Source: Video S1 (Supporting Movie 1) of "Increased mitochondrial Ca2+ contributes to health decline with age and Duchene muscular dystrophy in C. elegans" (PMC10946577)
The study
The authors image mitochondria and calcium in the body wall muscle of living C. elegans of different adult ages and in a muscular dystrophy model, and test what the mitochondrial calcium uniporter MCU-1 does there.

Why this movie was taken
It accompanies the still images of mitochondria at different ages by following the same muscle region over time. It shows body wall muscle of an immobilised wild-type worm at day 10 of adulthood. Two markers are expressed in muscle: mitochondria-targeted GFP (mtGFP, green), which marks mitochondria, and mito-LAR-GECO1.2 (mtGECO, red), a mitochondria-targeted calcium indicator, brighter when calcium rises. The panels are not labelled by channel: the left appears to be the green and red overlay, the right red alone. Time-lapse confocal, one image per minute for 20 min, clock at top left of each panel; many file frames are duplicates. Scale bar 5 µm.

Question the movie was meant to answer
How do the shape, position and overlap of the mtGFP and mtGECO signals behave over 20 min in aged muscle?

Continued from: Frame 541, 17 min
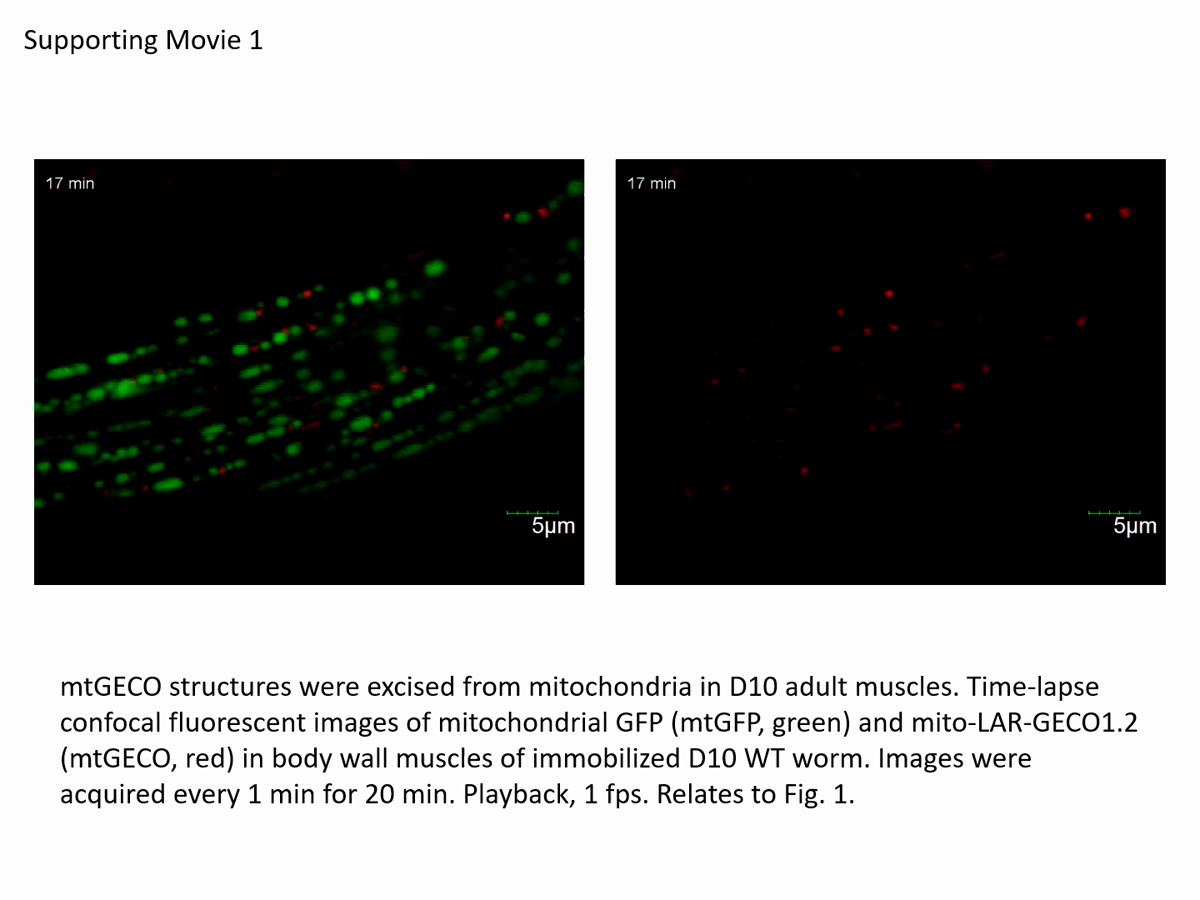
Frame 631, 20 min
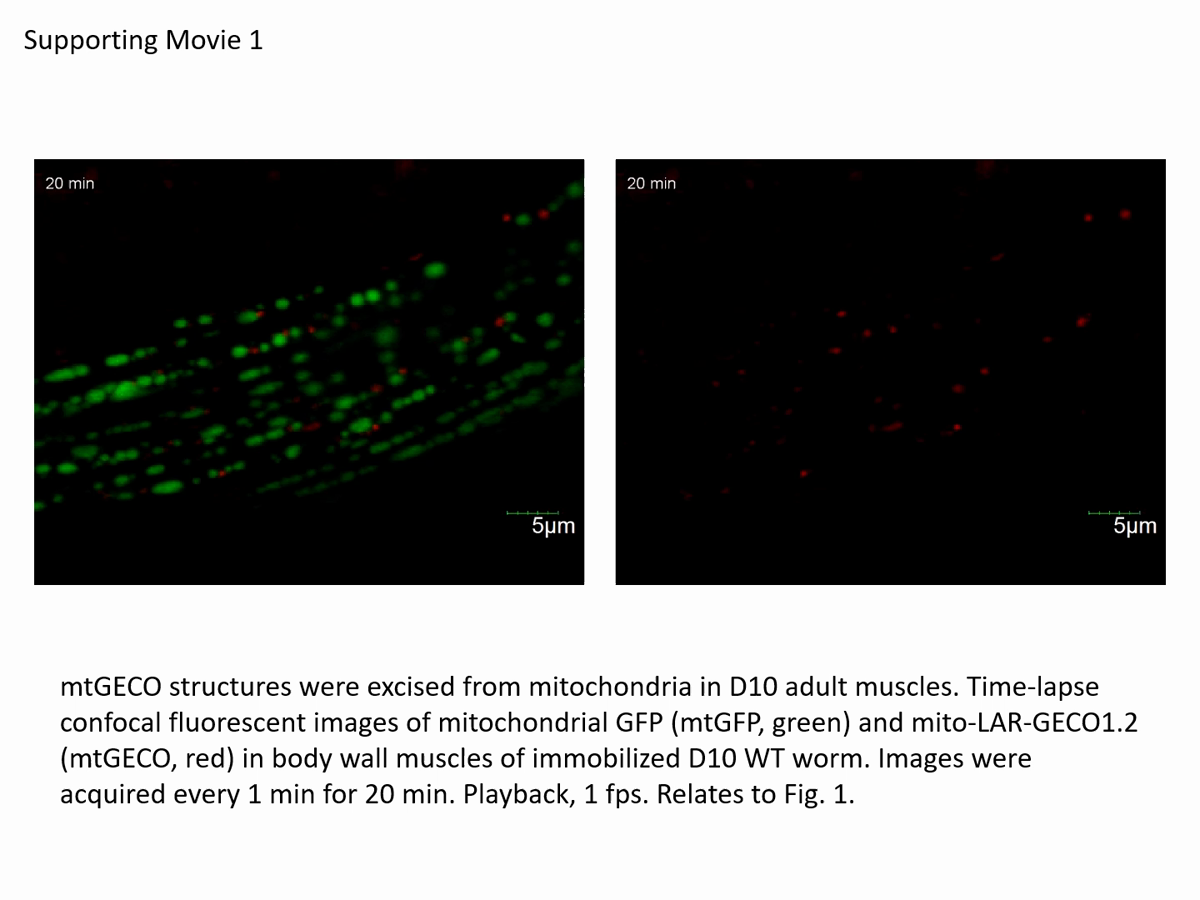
One mtGECO compartment is lost abruptly while most of its neighbours persist. The punctum along the upper row of ovals, at its brightest at 17 min, is gone at 18 min and does not return, yet the small mtGFP bodies on either side of it and the mtGECO puncta just below remain. Bleaching would not remove a single spot in one minute, and a simple focus shift should have dimmed its neighbours, so it may have moved on its own, lost calcium, or released its contents; no outward path is seen. Most compartments are thus long-lived, but not all.

Elsewhere, the punctum beside the large oval in the lower central rows nearly doubles, while the elongated structure near the central column becomes a dimmer, rounder spot. The fine thread thickens without shortening, which does not decide between a mitochondrial extension and a tubular compartment.

Along the lower margin, the necks in one bead row become shallower at 19–20 min. This could be pearling relaxing, but mtGFP has stopped dimming and signal outside the muscle keeps growing, so refocusing is as likely. The mtGFP ovals keep their rows without clear division. Over 20 min, then, the markers go from nearly matching to almost wholly separate in this aged muscle. That is compatible with excised mitochondrial material, but excision itself was never resolved, and fading of mtGECO from the mitochondria accounts for most of the change.

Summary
Body wall muscle mitochondria supply ATP beside the contractile lattice and take up calcium through MCU-1. In this day 10 muscle, most mitochondria are already separate ovals at 0 min, about 1.6 µm long and arranged in rows along the fibre, with threads, partly beaded, remaining along one margin. mtGECO is weak but largely follows mtGFP. Over the first 6 min the threads become beaded, and the ovals shorten and round, mostly by 8–10 min, without leaving their rows. mtGECO fades from the mitochondria from the first minutes and is almost gone by 10–11 min, while small compartments beside them, carrying mtGECO but little mtGFP, brighten. These compartments then brighten, dim, round up or lengthen individually: one streak on an oval's flank condenses into a compact body by 16–17 min, and one punctum vanishes between 17 and 18 min. Most remain near the same mitochondria to 20 min. No sustained muscle-wide calcium rise appears. Excision of mitochondrial material or indicator held in degradative compartments could both explain the puncta. mtGFP also dims by roughly two thirds as the muscle drifts about 4 µm, so bleaching and focus contribute to the losses.

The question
The movie answers the question partly. It shows clearly that overlap declines: the correlation between the markers falls from about 0.8 at 0 min to 0.3 at 8 min and to zero from 11 min. Most of this comes from mtGECO fading inside mitochondria: total mtGECO falls by almost 90%, whereas the signal in mtGFP-poor spots rises about threefold by 6–7 min, a gain less than a tenth of that loss, and then stays level. The mitochondria bead and round while keeping their order, and the puncta change brightness and shape but mostly stay in place, as the pair at the upper edge shows from 8 to 20 min. The gap beside the chain-end punctum opens because its oval shortens from 2.3 to 1.2 µm, not because the punctum leaves. Excision, stated in the caption, is not shown directly. No neck, pinching or transfer is resolved, and some puncta were already separate at 0 min. Single-plane, one-minute sampling could miss the event. Calcium level also cannot be separated from indicator amount or pH.

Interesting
1. The mtGECO compartments may be lysosomes or autolysosomes, where GFP is quenched; the R-GECO family is known to form non-functional lysosomal puncta in neurons (PMC5771076). Against this, strong acidity should dim this sensor too (pKa 5.8 even with calcium bound, PMC4214425). Imaging with a muscle LMP-1 marker, neutralising acidity to see whether mtGFP returns, and autophagy mutants would test it. Unlabelled worms would exclude age-related autofluorescence.

2. Threads become beads over about six minutes of imaging. This could be pearling caused by immobilisation, light or osmotic stress rather than ageing; in dye-loaded fibroblasts, laser exposure alone makes mitochondria pearl reversibly (PMC11853634). I am confident of the beading but unsure of its reversal, seen in one row only at 19–20 min and possibly refocusing. Faster z-stacks, lower light, photobleaching across beads to test matrix continuity, and drp-1 mutants would distinguish pearling from fission.

3. Mitochondria lose mtGECO faster than mtGFP, even in bodies whose mtGFP is not at the display ceiling: by 8 min roughly a tenth of the mtGECO remains against about two thirds of the mtGFP. Display cut-off of weak signal exaggerates the gap. Depolarisation may have lowered matrix calcium, the matrix may have acidified, to which the calcium-free sensor is sensitive (pKa 9.0), or the sensor may simply bleach faster. I am confident of the difference but not its cause. A calcium-insensitive mApple control, a membrane-potential dye and mcu-1 mutants would help.

